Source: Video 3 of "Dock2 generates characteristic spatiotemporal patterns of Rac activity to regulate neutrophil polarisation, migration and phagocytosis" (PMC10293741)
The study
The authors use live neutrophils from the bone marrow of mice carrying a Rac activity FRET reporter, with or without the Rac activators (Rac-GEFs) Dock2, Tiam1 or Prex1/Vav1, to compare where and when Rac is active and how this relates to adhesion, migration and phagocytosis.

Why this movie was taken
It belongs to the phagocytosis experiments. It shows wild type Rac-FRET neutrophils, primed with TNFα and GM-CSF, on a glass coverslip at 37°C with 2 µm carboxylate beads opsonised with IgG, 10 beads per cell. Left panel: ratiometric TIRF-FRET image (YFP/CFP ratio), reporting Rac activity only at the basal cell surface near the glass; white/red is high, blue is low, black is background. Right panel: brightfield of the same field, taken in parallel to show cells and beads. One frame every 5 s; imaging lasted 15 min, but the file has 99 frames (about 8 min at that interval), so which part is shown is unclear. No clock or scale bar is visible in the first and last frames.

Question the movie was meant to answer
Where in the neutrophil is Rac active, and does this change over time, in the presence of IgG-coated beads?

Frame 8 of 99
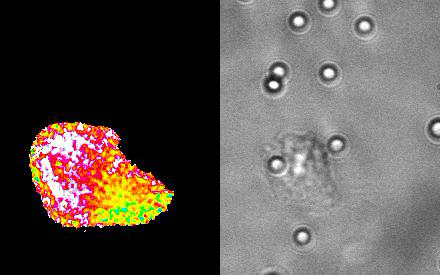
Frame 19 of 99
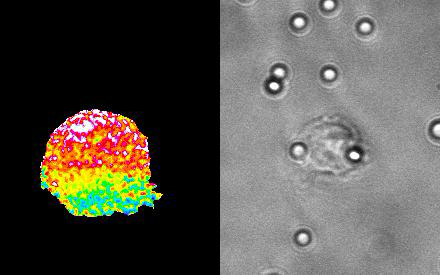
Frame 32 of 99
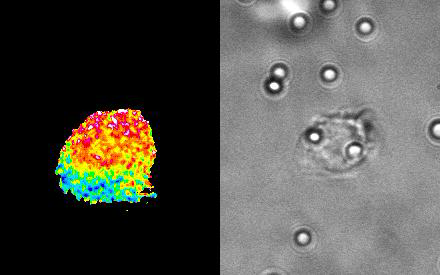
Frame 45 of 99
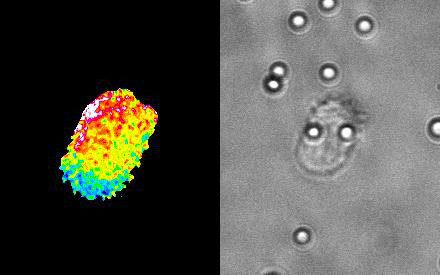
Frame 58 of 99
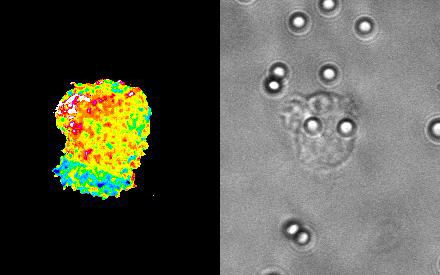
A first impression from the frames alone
Rac forms a crescent behind the edge of a new lobe, then reaches the margin. Seen: in two separate lobes the newest membrane has intermediate or lower Rac while a sharp high-Rac arc lies just inside it (frames 6-9 and 57-59). Later the high activity reaches the margin (frames 15-19 and 62). In frames 57-59 the arc also shifts from the front side of the lobe onto its flank. Inference: the arc may be a travelling Rac wave, or activation that follows new adhesion rather than starting protrusion. The recurrence makes it more than a single fluctuation. Sequential acquisition of CFP and YFP could produce a low rim on fast-moving edges.

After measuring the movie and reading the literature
Low Rac rim in two new neutrophil lobes
In two lobes of one mouse neutrophil, the newly spread edge showed a lower Rac signal than the membrane one to two micrometres behind it, but this did not appear in other advances of the same cell or in a second movie, and an imaging edge effect is not excluded.

A neutrophil extends a lobe by building actin under its front membrane, where Rac is expected to be active. The first reader saw, in two lobes of one cell, high Rac lying behind the new margin and reaching it later.

First, what went against a broad claim. No raw CFP or YFP, inert reporter, actin or adhesion marker exists here, so cause is untested. Video 2 shows the opposite, a high advancing rim in 46 of 55 frames. Video 1 has low rims on every edge, moving or not. I had favoured a lag that appears whenever the edge runs fast. A further test failed: outside the two lobes rim deficit does not grow with advance (rho +0.17, 45 frames), and at matched advance lobes are low in 9 of 9 frames but other advances in 5 of 18. Patches rise after first contact in 10 of 10 start frames in lobe 1, but only 5 of 9 in lobe 2.

What remains is a real pattern in the displayed ratio. The advancing rim is lower than membrane behind it in 9 of 9 frames of lobe 1 and 8 of 8 of lobe 2, by about 0.8 and 0.7 colour steps, strongest in frames 6-8 and 57-59; other periods average near zero or above. Lobe 2 has a true arc 11-17 px, about 1.2-2.2 µm, inside the edge; lobe 1 is a broad, partly saturated shoulder. The deficit ends by frames 17-20 and 60-62. The reported slide of the arc from front to flank is not supported: it keeps a depth of 11-12 px and moves with the lobe.

Two explanations are about equal. Either contact spread ahead of high Rac signal in these lobes, or thin new lamella gave weak signal and a lowered ratio. The paper's mean line scans fall at both cell ends, and rims are noisier, favouring the artefact; noisy slow edges at frames 41-46 without a deficit favour biology. Sequential exposure is excluded, since capture was simultaneous.

The paper reports Rac highest at the leading edge and oscillating peaks; Fig. 8B shows neither arc stage, and its labels imply 8-9 s per frame against a stated 5 s. The nearest paper I opened, PMC8942371, reports Rac1 lowest at peak protrusion speed in other cells. What would be new is only a primary-neutrophil example: two lobes, one cell.

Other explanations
1. Edge or TIRF artefact, about 40%, level with the best reading: new lamella gives weak signal and the ratio is pulled down by background, the 2-pixel mean filter or imperfect alignment. For: Video 1 rims are low at every edge class; the paper's mean line scans drop in the outermost bin at both front and back (Figs 3C, 6B); local noise is higher at rims; larger, newer patches start lower in general. Against: equally noisy slow edges at frames 41-46 have no deficit; static edges at frames 1-12 are not low at 2-4 px, though they dip at 6-8 px; the lobe 2 peak lies 11-17 px in; equally fast advances outside the lobes are not low, although lamella thickness there is unknown.

2. Wave, or local fluctuation of Rac, about 17%. For: lobe 2 signal peaks and falls, and only 5 of 9 start frames rise; the paper describes peak shifts lasting 6-8 s. Against: sampling at 5 s or more cannot resolve those, and the arc stays at nearly constant depth (11-13 px, frames 56-59) rather than crossing the lobe.

3. Bead-driven Rac, low. Lobe 1's high zone lies beside a bead but spreads well beyond it; lobe 2 grows towards a bead doublet before clear contact. Floating-bead shadows near lobe 1 occur in frames 5 and 7 only.

4. Sequential CFP/YFP exposure, below 3%: Methods state simultaneous two-camera capture.

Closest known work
Nearest opened: PMC8942371. Same: Rac1-GTP falls after protrusion onset to a nadir at maximal edge velocity, measured 1-2 µm from the edge, and low signal in the outer 1 µm is put down to segmentation. Differs: not neutrophils, many cells, time course at the edge rather than an arc in a lobe. PMC10297213 (opened): peaks of Rac1 and Cdc42 activity follow peak edge velocity, citing Machacek 2009; other cells and a model. PMC4766498 (opened): Rac1 rises at once near the edge in PDGF-induced protrusions; differs. PMC10724141 (opened): about 0 s delay; differs. PMC2885353 (Machacek 2009): not available; recalled as Rac1 about 2 µm and 40 s behind the edge, a lead only. PMC10553818 (abstract only): Rac negative feedback at the front of HL-60 cells. PMC3988842, guessed id for the earlier Rac-FRET work: not available, so that paper remains unread. Left as new: at most a primary-neutrophil example, in two lobes of one cell.

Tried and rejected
Speed-dependent lag as a general rule: dropped; no relation outside the lobes (rho +0.17, 45 frames) and not low at matched speed. Front-to-flank motion of the arc: not supported by centroid and depth. Repeated frames: none. Fixed camera shift: W/NW deficits occur in both lobes (-0.5 to -1.0) but are small or absent there at frames 13-53 and 63-99. Sequential exposure: excluded by Methods. Whole-perimeter profiles mix edge types. Nearest 16-colour matching fitted poorly. Fixed-line kymographs support lobe 1, especially north-west, but lobe 2 is patchy (frame 58 peaks 2 px from the edge on that line). Bleaching history: not testable without raw channels.

